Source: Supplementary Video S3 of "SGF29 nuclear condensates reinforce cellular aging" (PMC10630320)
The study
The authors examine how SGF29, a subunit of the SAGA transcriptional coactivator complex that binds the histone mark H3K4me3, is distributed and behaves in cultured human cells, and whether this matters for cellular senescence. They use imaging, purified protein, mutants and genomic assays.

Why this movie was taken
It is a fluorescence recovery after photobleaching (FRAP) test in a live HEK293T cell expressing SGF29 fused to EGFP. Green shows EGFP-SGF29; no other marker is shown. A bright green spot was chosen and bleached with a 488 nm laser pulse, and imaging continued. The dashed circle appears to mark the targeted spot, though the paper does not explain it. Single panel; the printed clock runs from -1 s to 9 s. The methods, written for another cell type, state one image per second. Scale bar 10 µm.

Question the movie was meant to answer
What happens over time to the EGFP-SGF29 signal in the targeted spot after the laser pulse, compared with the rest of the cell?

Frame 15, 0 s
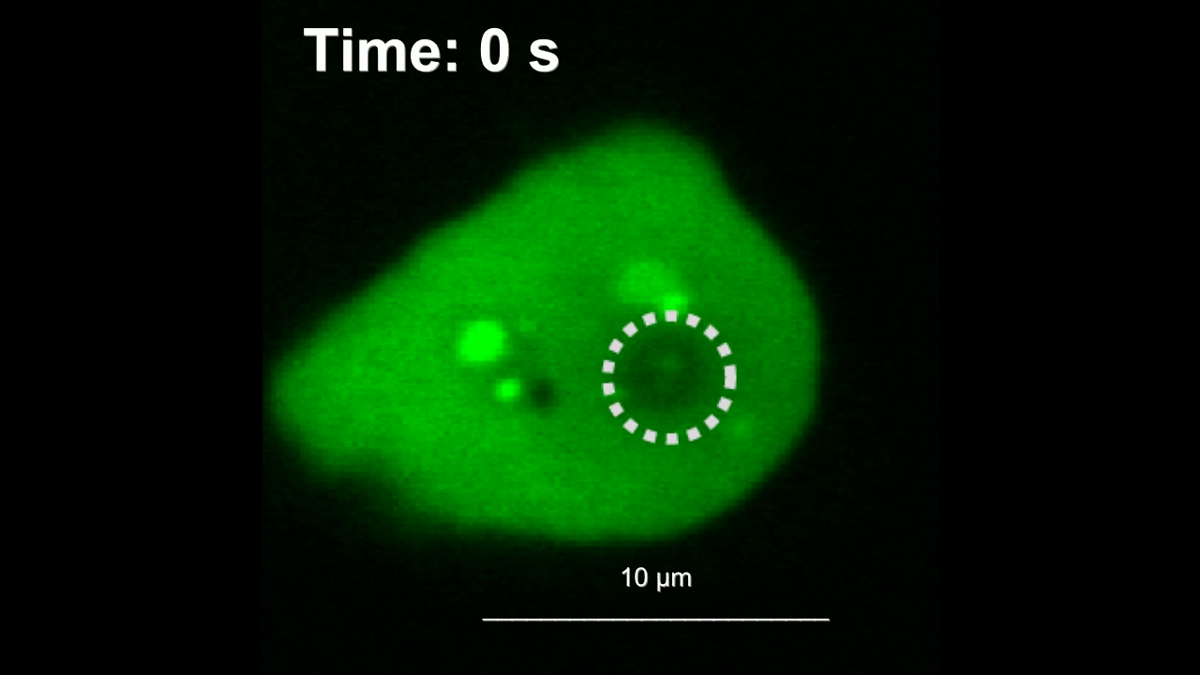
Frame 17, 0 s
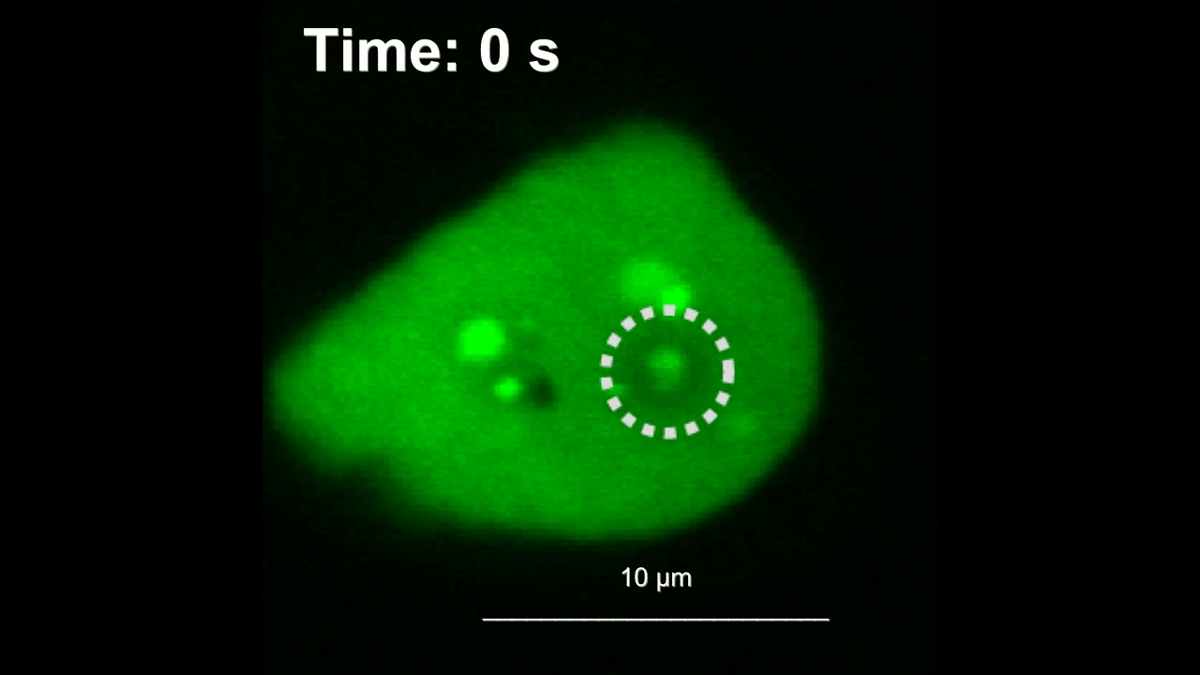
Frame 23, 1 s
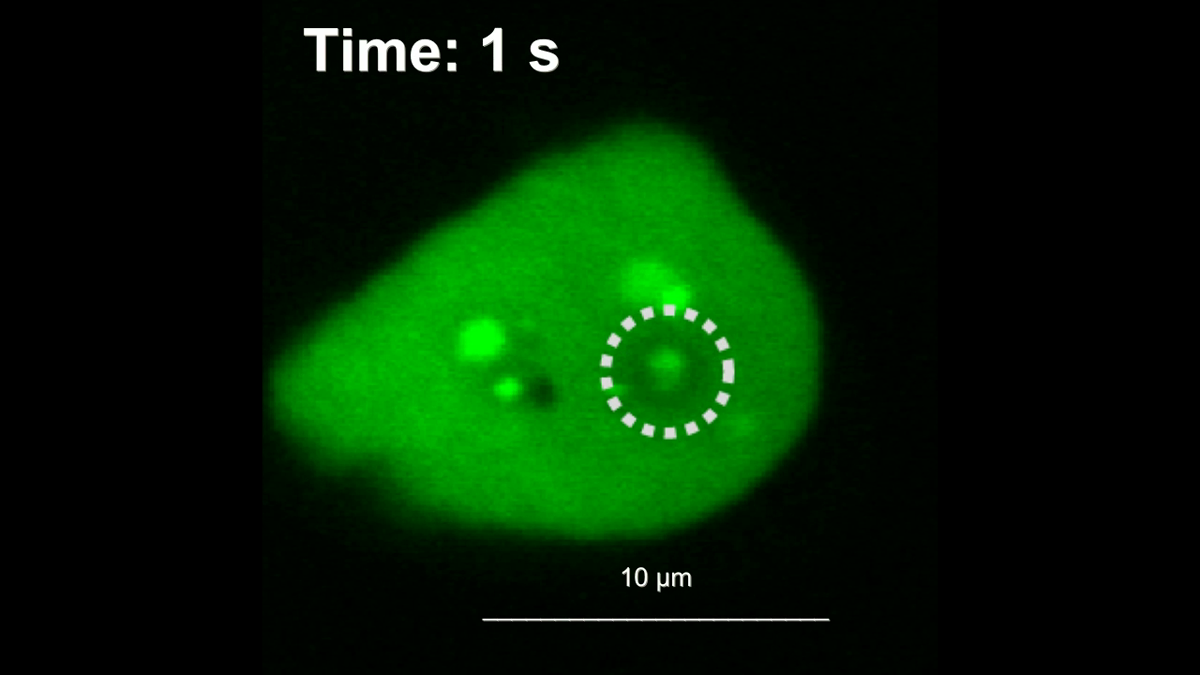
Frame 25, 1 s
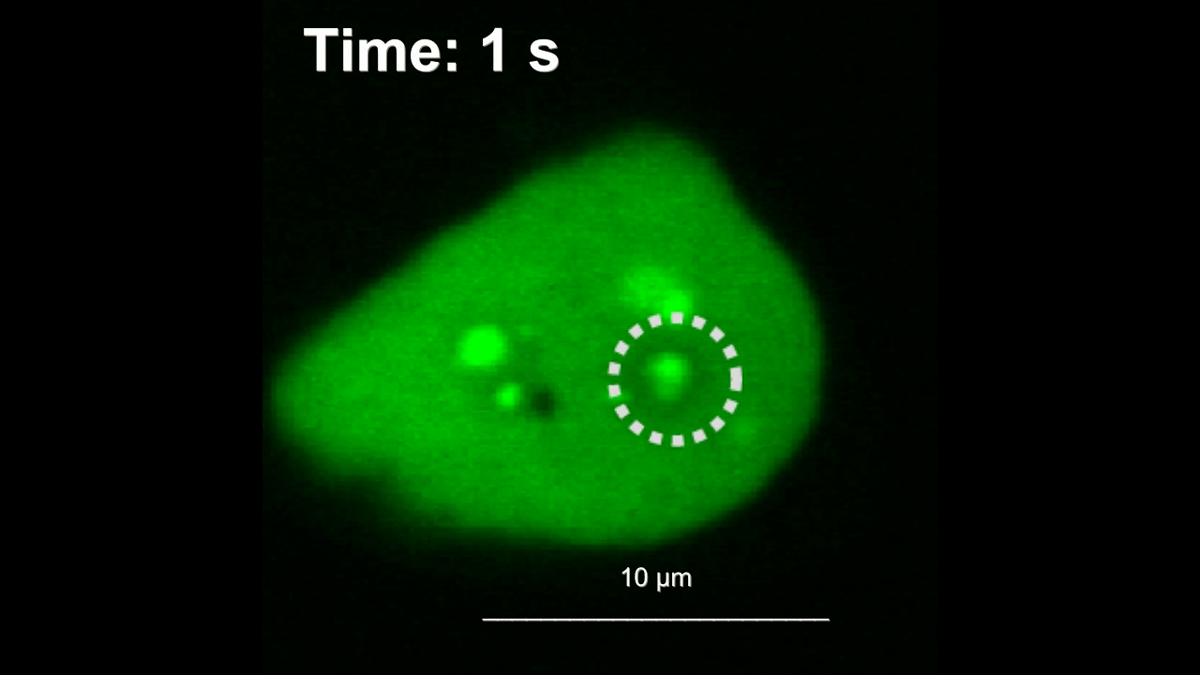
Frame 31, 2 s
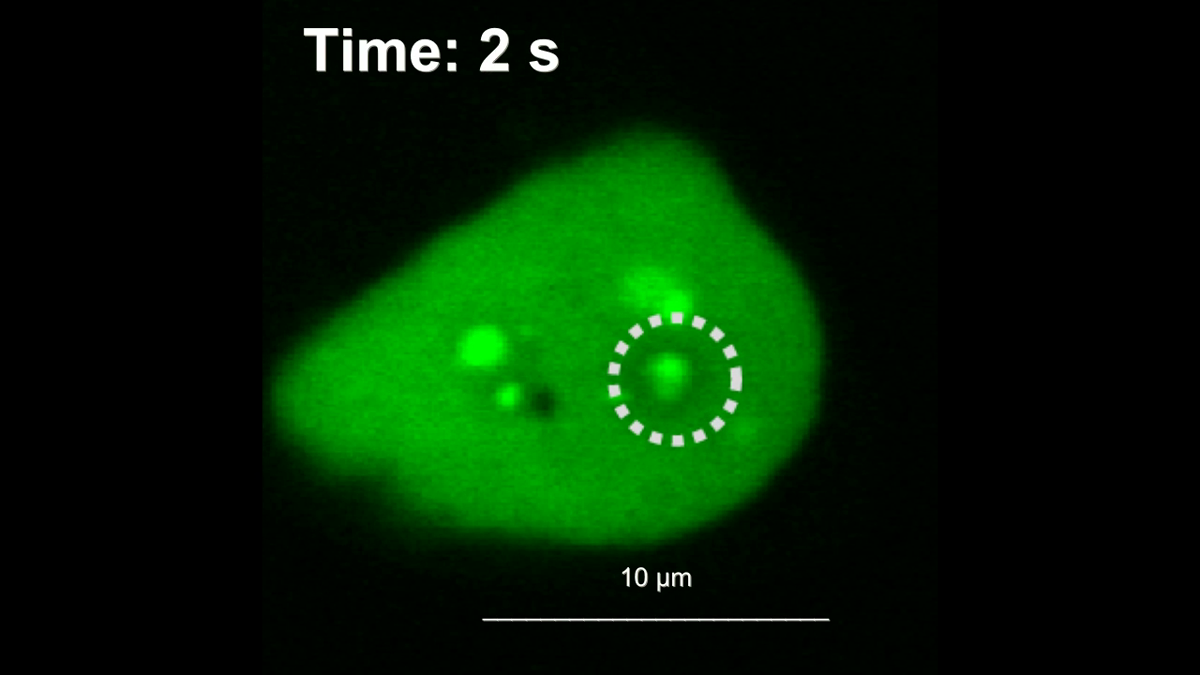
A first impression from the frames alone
The bleach gradient crosses the whole outlined body with no visible step, suggesting that all of it is one compartment. Seen: after the pulse the dilute pool is dimmest near the target and brightens smoothly toward the tapered end. It then evens out over the remaining images while its average stays nearly constant (notes 2, 14, 16, 17). No edge or step in brightness appears at any time. Known: SGF29-EGFP is about 60 kDa and should cross an intact nuclear envelope slowly compared with these seconds. A nucleus and cytoplasm sharing this plane should therefore show a sharp boundary between a depleted and an undepleted compartment. Inference: the outline is either one large nucleus or cytoplasm imaged at a level that misses the nucleus. Both readings are awkward. A nucleus would usually show nucleoli larger than the one small dark patch, unless SGF29 enters them, and the pointed shape is unusual. Cytoplasm would mean that the foci are not on chromatin. The bleach therefore acts as a compartment test on whether H3K4me3 binding could hold these foci.

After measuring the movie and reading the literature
Bleached SGF29 pool spreads through one nucleus
In the one HEK293T cell filmed, the dim zone left by bleaching spreads smoothly through the glowing body with no internal wall detected, as expected if the body is a single nucleus filled with mobile SGF29, although no stain proves that it is a nucleus.

What could not be tested comes first. This is one HEK293T cell bleached once, with no DNA or lamin marker and no z-stack, so nuclear identity is inferred.

A bleach can reveal compartments: if nucleus and cytoplasm share an optical section, bleaching one should leave a step at the envelope. The first reader saw no step and wondered which of the two the body is.

The observation holds in 1 of 1 HEK293T cell. The file contains 12 distinct images. Just after bleaching, dilute EGFP-SGF29 keeps 69% of its brightness 2 um from the target, 87% at 4-5 um and about 98% at 9-11 um. The difference between far and near sides then falls from 0.255 to 0.084, while the mean drops only 1.6%.

The step test could see what it sought. In later images the largest step beyond uniform diffusion is 0.027, whereas a simulated mid-body wall of 1 um/s gives up to 0.058 and a sealed wall up to 0.20. Uniform diffusion near 3 um2/s fits with error 0.028; sealed mid-body walls more than double this.

Some measurements go the other way. The last image is less even than uniform diffusion predicts (0.084 against 0.061). A leaky wall near the tip fits as well as no wall, and leaky mid-body walls only slightly worse. The step test used vertical lines and is uninformative for the first post-bleach image, which seeds the simulation; there the evidence is smooth profiles.

What is the body? Its section, 132 um2, resembles the paper's HEK293T EGFP-SGF29 nuclei, some angular and with few dark holes; EGFP-alone cells look larger, by eye. The text places the spheres in nuclei. In the one hMPC FRAP movie the same kind of gradient spreads inside one nucleus, with dim cytoplasm outside. Against this, S3 is pointed and shows no clear cell border outside.

So "one compartment" is supported for sealed or slow mid-body walls; "both readings are awkward" is not. An ordinary nucleus is most likely (about 85%, inferred). The bleach cannot say whether H3K4me3 holds the foci.

Supplementary Fig. S4c shows apparently this cell but plots only the punctum. Nucleus-wide SGF29-eGFP mobility was already measured (PMC5599802), as was whole-nucleus loss from a small bleach (PMC11455965). Only the spatial map in this cell is new. One caution: about 13% of the dilute pool was lost, so an uncorrected punctum curve may understate recovery; I found no such correction described.

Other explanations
(a) Cytoplasm in a plane missing the nucleus: about 5%. For: pointed shape, no visible cell edge outside; a single cytoplasmic compartment would give the same gradient. Against: nucleus-restricted SGF29 in other panels and movies.
(b) Nucleus-cytoplasm continuum (ruptured envelope or mitosis): about 4%. For: no step. Against: not rounded, nuclear-sized, interphase-like foci.
(c) Two compartments with a leaky wall or a wall at the tip: about 4%. For: slower final evening out than uniform diffusion (0.084 vs 0.061); a leaky tip wall fits as well as none, and mid-body leaky walls only slightly worse. Against: no step above 0.027 where P of 1 um/s or less at mid-body would show; about 60 kDa proteins are expected to cross an intact envelope far more slowly than that (established knowledge). Tip thickness and rim motion could also cause the residual.
(d) Display or focus artefact: about 2%. Against: the ratio pattern is centred on the target and relaxes with time. For: rim is soft (1.28 um vs 0.81 in S2), drift up to about 20 px, late dips to 0.76 at the lower rim; display scaling is unknown.

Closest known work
PMC5599802 (opened by passages), nearest: SGF29-eGFP in U2OS nuclei; FRAP recovery in about 10 s with no detectable immobile fraction, FLIP over whole nuclei, FCS D_fast 7.53 and D_slow 1.26 um2/s. Same: mobile nucleus-wide pool; my apparent 3 um2/s lies between. Differs: low expression, no map of the bleach gradient, no large foci at issue.
PMC11455965 (opened by passages): CapG-GFP; bleaching an area smaller than the nucleus bleaches the whole nucleus, with the envelope a barrier on a scale of minutes. Same compartment logic; different protein and cell.
PMC3557157 (search result only): quantitative FLIP.
PMC10630320 (source, opened).
Left as new: only the spatial map in one overexpressing HEK293T cell; no new principle.

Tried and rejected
Centroid registration left rim artefacts, so five-landmark affine registration was used (residual up to 4.4 px). A first S2 dilute mask excluded the bleached area and was redone; S2 was not registered, so its near-target ring jitters (e.g. 0.672 then 0.533). Barrier models did not improve the fit beyond a negligible 0.0002. Checks stopped on errors; only values printed before the error are used, and the failed steps were rerun in checks. A search for a cytoplasmic shelf outside the S3 body found an uneven fading halo without a clear border: inconclusive.

